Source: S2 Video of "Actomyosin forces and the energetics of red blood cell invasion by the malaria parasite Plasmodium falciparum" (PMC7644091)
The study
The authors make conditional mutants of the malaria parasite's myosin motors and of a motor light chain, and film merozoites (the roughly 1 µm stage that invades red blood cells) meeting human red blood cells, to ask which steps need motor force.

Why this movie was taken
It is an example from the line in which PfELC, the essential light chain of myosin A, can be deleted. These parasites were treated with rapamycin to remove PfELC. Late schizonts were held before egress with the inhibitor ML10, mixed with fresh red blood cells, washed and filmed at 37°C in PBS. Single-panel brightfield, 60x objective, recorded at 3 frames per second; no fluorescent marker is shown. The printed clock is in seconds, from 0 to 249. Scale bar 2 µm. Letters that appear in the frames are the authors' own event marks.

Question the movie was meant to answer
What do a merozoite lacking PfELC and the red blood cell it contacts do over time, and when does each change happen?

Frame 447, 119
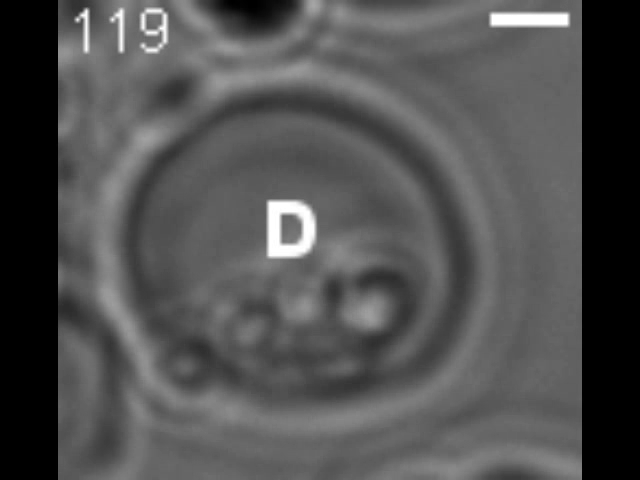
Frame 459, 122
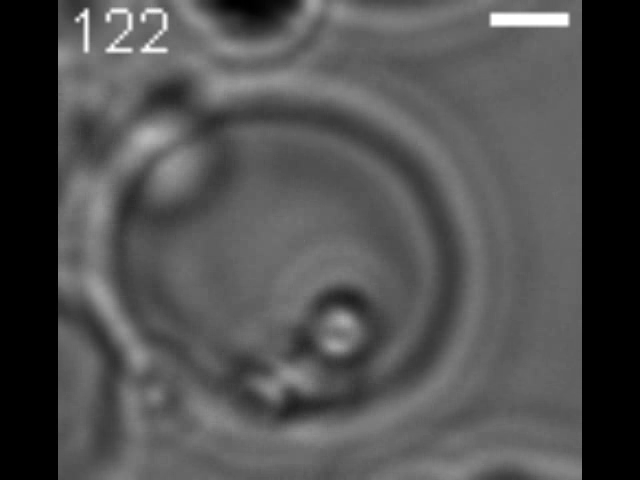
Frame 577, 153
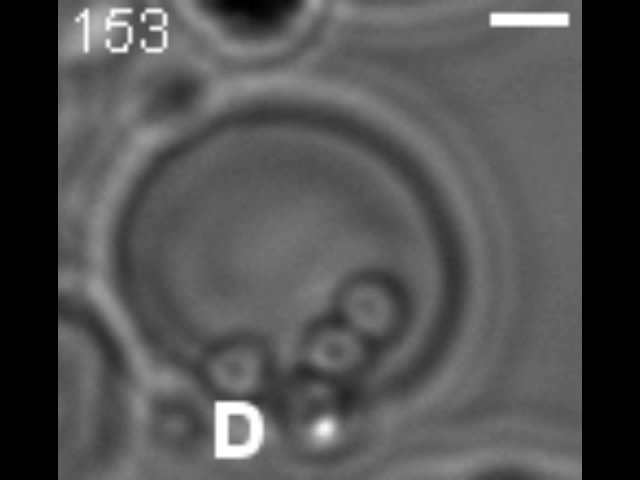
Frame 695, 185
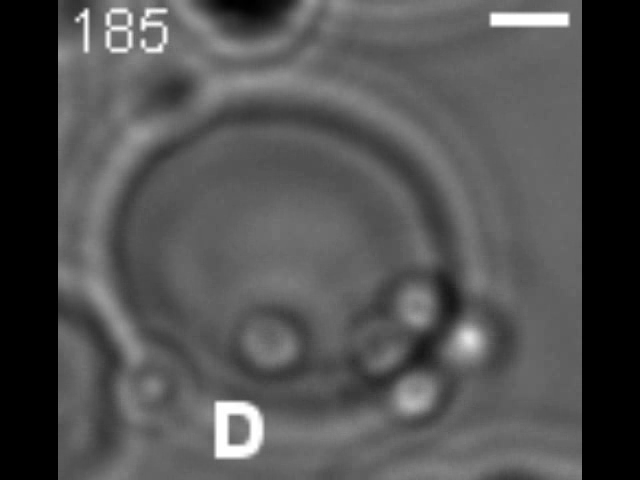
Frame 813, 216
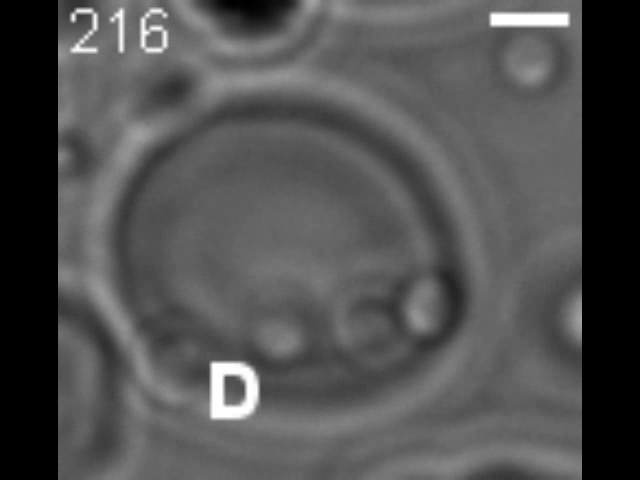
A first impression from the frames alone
The later reversible deformation bouts recur about every 20 s. My notes place the clearest inward movements near clock 118, 157, 178, 197 and 217. The last four are 21, 19 and 20 s apart, and 118 to 157 is about twice that interval, with weaker events near 127 and 144 between. Each bout recovers within seconds. Random wrapping and peeling should give scattered intervals. A steady rhythm would suggest a cycle, such as slow loading and slipping of a weakened motor, repeated parasite secretion or calcium pulses, or elastic recoil of the host. The times are seen in the frames. The rhythm is inferred from very few events, and I set the event threshold by eye.

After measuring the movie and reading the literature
Repeated parasite pushes; 20-second rhythm not shown
In one filmed encounter, a malaria parasite with a weakened motor pressed into a red cell at least five times and was returned to the edge each time, but the apparent 20-second beat is not statistically secure.

The rhythm could not be tested where it matters most: no other movie shows this mutant, and drift defeated quantitative traces of the controls. In the one movie available, the tests mostly go against it.

What is seen: in one encounter, a merozoite without the essential light chain of its myosin motor sits at the lower-left edge of a red cell and presses inward near 118, 157, 178, 197 and 217 s, returning within seconds (sheets). All five bouts are visible by eye. Four of five pass a fixed rim-motion threshold; 217 s does not. In three, the near rim moves in while the opposite rim moves out by 0.12-0.32 um, so the whole host is pushed. A neighbouring cell shows no matching pulse.

The last three gaps are 21, 19 and 20 s. But the same thresholds also find a shift at 24.5 s and, at 2 SD, an episode at 126.4 s. The latter breaks the beat and may partly belong to crowding neighbours, so it cannot simply be kept or dropped. With all seven later events the best period is 10 s and the scan is not significant (p=0.10). The hand-picked five fit 19.75 s closely, but correction for choosing five gives p=0.03 of seven or 0.29 of nine. Autocorrelation, which needs no event list, gives p=0.43 at the near rim and 0.08 at the far rim for 112-224 s. Starting after the first bout, the far rim peaks at 20.3 s (p=0.014, or 0.09 over all lags). This test found 40 of 60 synthetic 20 s trains, so a real rhythm could be missed.

The better account is a series of failed deformation attempts. None of 53 myosin A-null events deformed the cell; 40% of 113 light-chain-null events did, and none entered. Motor origin in this cell is inferred; calcium and secretion are untested in brightfield.

The movie letters deformation four times, omitting 197 s, while Fig 5D shows only the last bout. Figs 4, 6, 7, S2 and S3 plot no intervals. Nearest published: merozoites lacking PfRh5, PfPTRAMP or PfCSS make repeated rounds of deformation, and multiple waves were noted earlier. What remains new is one light-chain-deleted example with timed bouts. A decisive test needs blind event times from many such encounters.

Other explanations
1. A true ~20 s cycle (motor load and slip, secretion or calcium pulses): about 10%. For: last gaps 21, 19, 20 s; 118 to 157 is two cycles; far-rim autocorrelation peaks at 20.3 s (p=0.014 at that lag after 122 s). Against: that window was picked after seeing the data, the lag scan gives p=0.09, near-rim autocorrelation gives p=0.43-0.63, and the 127 and 144 s episodes break the beat.
2. Passive stochastic adhesion, wrapping and peeling: about 12% as the main cause. For: a model gives dynamic deformation, with rotational diffusion time about 20 s. Against: no deformation in MyoA-null events; cytochalasin D largely suppresses strong deformation.
3. Neighbouring merozoites, focus or drift: likely for 127 and possibly 144 s, where neighbours crowd the target; unlikely for 118, 178 and 197, where near and far rims move together.
4. Host elastic recoil as pacemaker: under 3%; recovery takes seconds (inference).
The percentages of 1 and 2 overlap with the main account: attempts could be motor-driven and also rhythmic.

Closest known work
Nearest: PMC9712106 (passages opened). Merozoites lacking PfRh5, PfPTRAMP or PfCSS go through rounds of rising and falling surface contact in repeated unsuccessful attempts. Same: repeated reversible deformation by an attached merozoite that fails. Differs: motor intact, invasion complex missing, lattice light-sheet over the first minute; no period in the passages read. Left as new: one ELC-deleted example over about 100 s, with bout times; the rhythm is not established.
PMC4344246 (passages opened): deformation "can occur in multiple waves"; cytochalasin D reduces it. Not ELC loss; no period seen.
PMC7269671 (passages opened): simulated stochastic bonds give dynamic deformation; cites work placing calcium release at the invasion stage only.
PMC4687929 (passages opened): deformation scoring only.
PMC7644091: the source.

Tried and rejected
Single dark-rim tracking: captured by passing merozoites and letters. Single-angle profile correlation: jumps near the parasite. Patch dissimilarity: its largest control peaks include passing parasites and letters. Traces of S1, S3 and S4: registration failed in S1 and S4, S3 not used. Stage drift: rejected for the main bouts. An earlier statement of mine that fixed thresholds find at most three named bouts in rim averages is superseded: 2-2.5 SD finds four. Searches for a matching rhythm found none.

